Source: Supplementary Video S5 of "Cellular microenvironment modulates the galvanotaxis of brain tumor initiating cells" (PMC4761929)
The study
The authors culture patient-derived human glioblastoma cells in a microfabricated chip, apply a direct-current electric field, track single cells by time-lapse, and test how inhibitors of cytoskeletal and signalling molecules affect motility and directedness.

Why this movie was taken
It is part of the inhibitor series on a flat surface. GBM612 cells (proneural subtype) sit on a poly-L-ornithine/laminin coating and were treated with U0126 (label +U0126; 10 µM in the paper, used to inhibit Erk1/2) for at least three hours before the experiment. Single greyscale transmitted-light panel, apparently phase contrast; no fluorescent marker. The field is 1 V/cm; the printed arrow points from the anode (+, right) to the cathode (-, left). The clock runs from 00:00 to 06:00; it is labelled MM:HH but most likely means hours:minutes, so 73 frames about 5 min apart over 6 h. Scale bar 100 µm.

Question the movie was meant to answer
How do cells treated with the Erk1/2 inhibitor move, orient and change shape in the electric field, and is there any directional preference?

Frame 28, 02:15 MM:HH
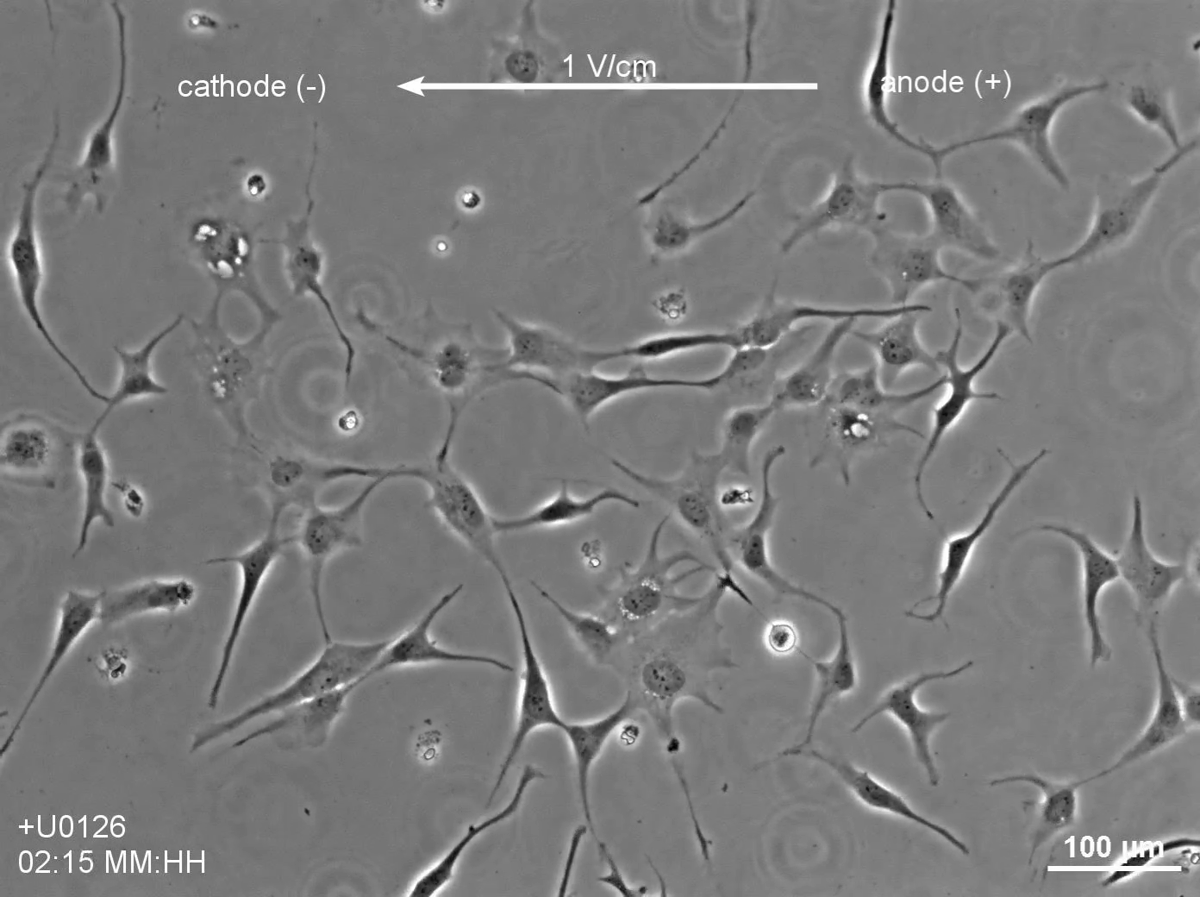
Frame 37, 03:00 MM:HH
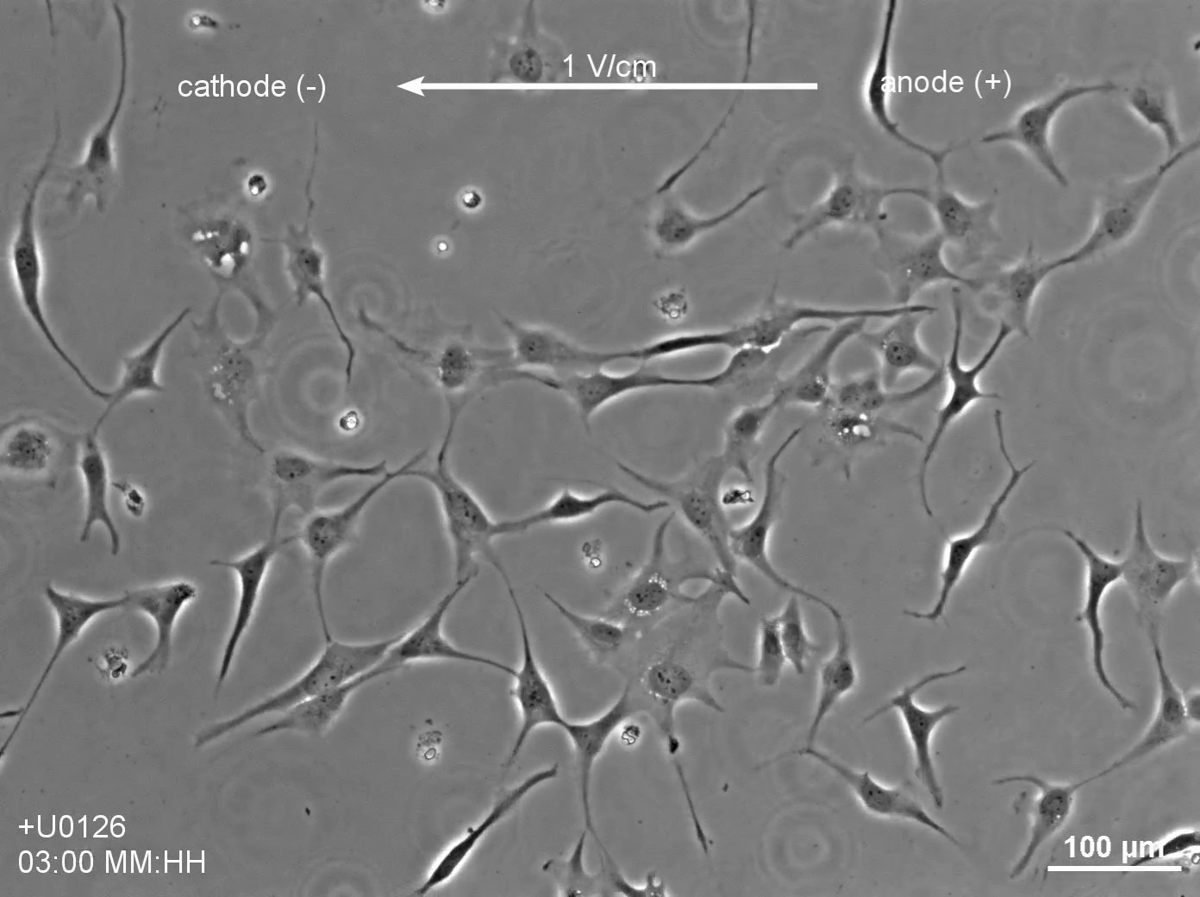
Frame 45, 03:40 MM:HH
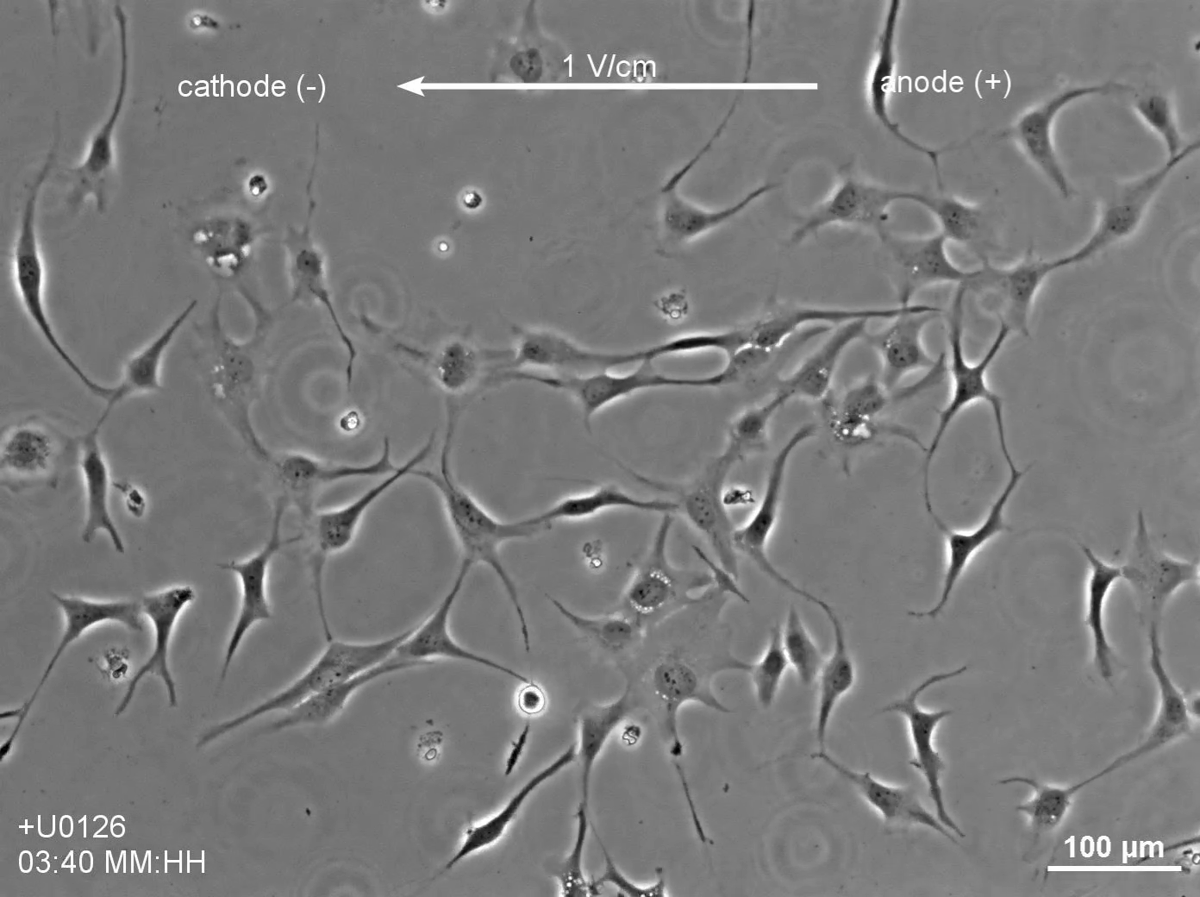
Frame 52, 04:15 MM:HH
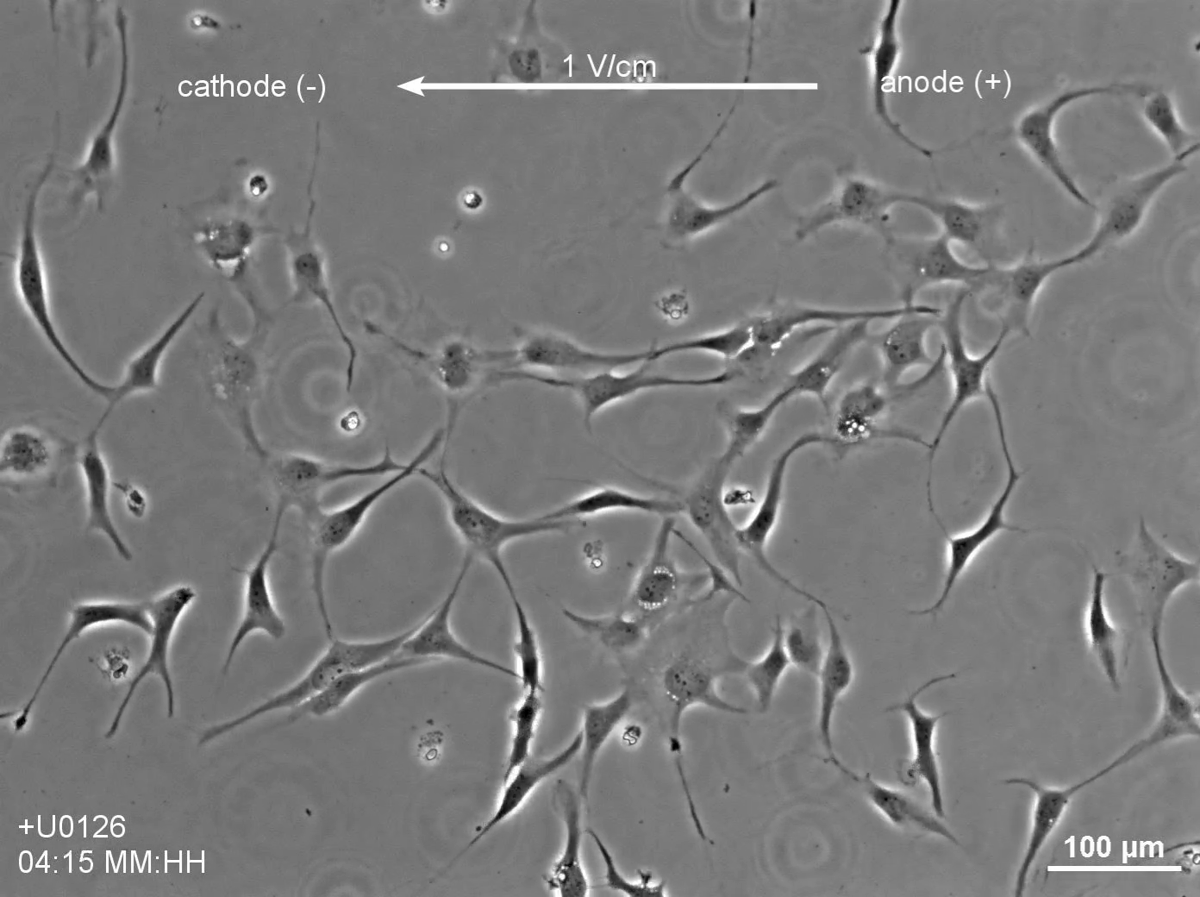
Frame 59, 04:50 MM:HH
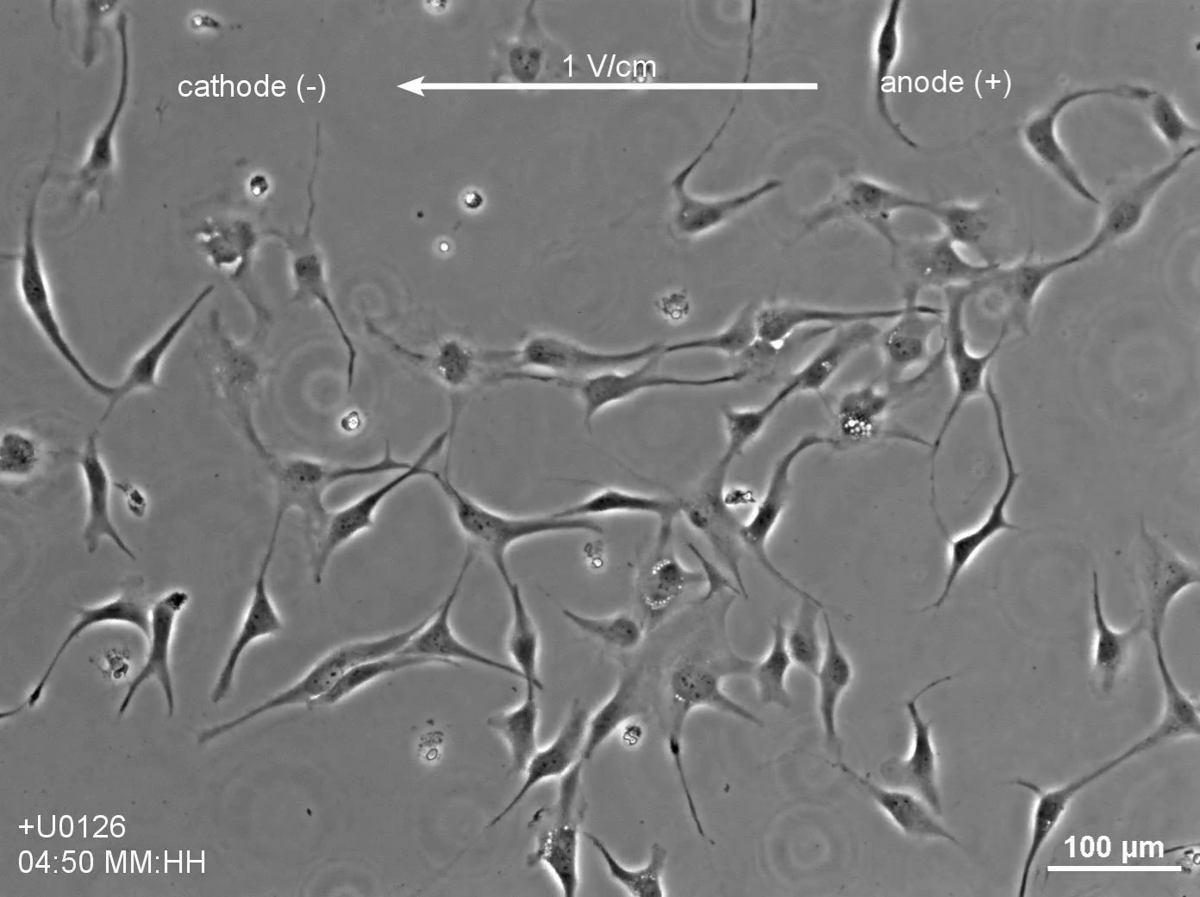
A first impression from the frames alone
A piece of process severed at mitotic entry stays shape-changing for nearly four hours. Frames: the dark remnant pinches off by about 02:00–02:10 and loses its thread to the mother or daughter by about 02:50–03:00. Instead of fading it sits among a neighbour's processes, sends out a narrow arm around 03:40–04:15, and is a small spiky star by 05:35–06:00. No nucleus is evident. Inference: it may be an autonomous cytoplast with its own actin and adhesion machinery; overlap with a neighbour's process could instead supply the movement. Known: anucleate fragments of some other cells can crawl.

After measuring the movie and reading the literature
Process piece lost at division stays active
In one of seven glioblastoma cell divisions whose outcome could be seen, the end of one of the cell's arms stayed behind on a thin thread, was no longer visibly joined when division ended, and then kept changing shape for about three hours without a visible nucleus, although joining with a neighbouring cell cannot be ruled out.

What cannot be settled comes first: this is one unlabelled phase-contrast channel, so whether the piece is membrane-separate and truly without a nucleus is untested, and it is one event in seven divisions with a visible outcome.

Cells that round up to divide must deal with their long arms. Here a glioblastoma cell enters mitosis at about 1:50-2:00. The far end of its up-left process condenses into a dark bead while the part near the cell body thins to a thread. The first reader took this as severing at mitotic entry. It is not: the thread stays measurable through mitosis and is still seen at 2:55; from 3:00 its contrast is close to blank field, though slightly above it. The visibly separate life is about three hours, not four.

The shape changes hold. The remnant is followed in every frame to the end. Between 3:25 and 3:45 an arm grows out of its core from 18 to 40 um, about 1.1 um/min, reaches about 50 um, lasts over an hour and withdraws by about 5:20; short spikes follow. Drift is small. A decorrelation score did not help: one static-looking speck scored as high as the fragment. The case for activity rests on the arm.

Other divisions give context. In the second division of this movie and one under LY294002, a bead on a thread forms and a daughter flows back into it. None of three untreated divisions in S1 left a bead, but only one was seen through rounding. An inhibitor effect on the bead stage is therefore open. Failed recovery is an inference from one case; its cause is unknown.

The weak point is the neighbour. Its fingers lay at this spot before the division and a grey band touches the fragment at 6:00; measured darkness also rises when the arm is included, as takeover would predict. I give a separate living fragment 0.6, takeover 0.23. The arm's direction says nothing about the field.

The paper excluded dividing cells from tracking and does not report this in the passages, Figures 2 and 4, or supplement s9. The nearest paper opened, on human radial glia, shows a mitotic thread with beads that a daughter inherits and re-expands. Cells without a nucleus are known to polarise and migrate. What is left as new is a single candidate case in which the piece was not recovered and stayed protrusive.

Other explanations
(a) Fused with, taken over by, or overlain by the vesicle-rich neighbour, whose cytoplasm powers the arm: 0.23. For: fingers and grey band touch the core; darkness with the arm rises from about 9,000 to about 14,000. Against: the core keeps its own darker outline, the arm starts at the core, and the core hardly moves. The rise may be a threshold effect, since the arm joins the segment only at frame 46.
(b) A hidden thread still joins it to a daughter: 0.1. For: phase contrast misses the finest tethers, and residual contrast is 1.2-2.2. Against: the same measure does find the thread in frames 27-32, and both daughters spread elsewhere.
(c) Dead debris moved passively: 0.05. For: one static-looking speck scored as high on decorrelation. Against: a 50 um arm grows, lasts over an hour, withdraws, and new spikes follow.
(d) Imaging artefact: under 0.02.
(e) Drug or field effect: cannot tell. Beads on threads were seen only in inhibitor-treated movies (U0126, LY294002), and 0 of 3 in untreated S1, so an inhibitor effect is not excluded; U0126 itself is not required for the bead stage. No no-field movie was opened. The arm points up and toward the cathode, against the paper's anodal protrusions, but lies on the mother's old axis and n=1.

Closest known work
Nearest opened: PMC5290330 (passages). Human neuroepithelial cells retract the basal process at mitosis; radial glia thin it to a near-invisible fibre with varicosities that one daughter inherits and re-expands. Same: thread and beads in mitosis, recovery by a daughter. Differs, and all that is left as new: in one division here the piece is not visibly recovered and stays protrusive; no passage found describes an abandoned live fragment. Its reference list names Kosodo 2008 (basal process divided before anaphase), not opened and potentially closer.
PMC7619237 (passages opened): endothelial cells may keep protrusions and active filopodia in mitosis. Same: incomplete retraction. Differs: the protrusion stays part of the cell.
PMC7500557 (passages opened): polarity and 1D/2D migration can persist without a nucleus. Same: nucleus not needed. Differs: artificial cytoplasts.
PMC7842913 (abstract only): fragmentation from failed rear retraction under BepC. Same: failed retraction leaves cytoplasm. Differs: bacterial effector, migration.
PMC13419584 (preprint, abstract only): motile anuclear neutrophil cytoplasts. Same: moving without a nucleus. Differs: cell type and origin.
Recalled, not opened: microplasts; keratocyte fragments, including their response to electric fields.

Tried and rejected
Template and bright-halo searches for mitoses gave many false hits and are not used as counts. Fixed-threshold segmentation joins or loses the arm with small grey changes, so its area and darkness are not read as volume. Tip tracking merged with neighbours at frames 64, 65, 67. The decorrelation score is not used as proof because a static-looking speck scored like living structure and a living daughter scored like blank field. The third S5 division leaves a dark bead by frames 69-73, fate unseen. Ten literature searches used, several returning nothing relevant.

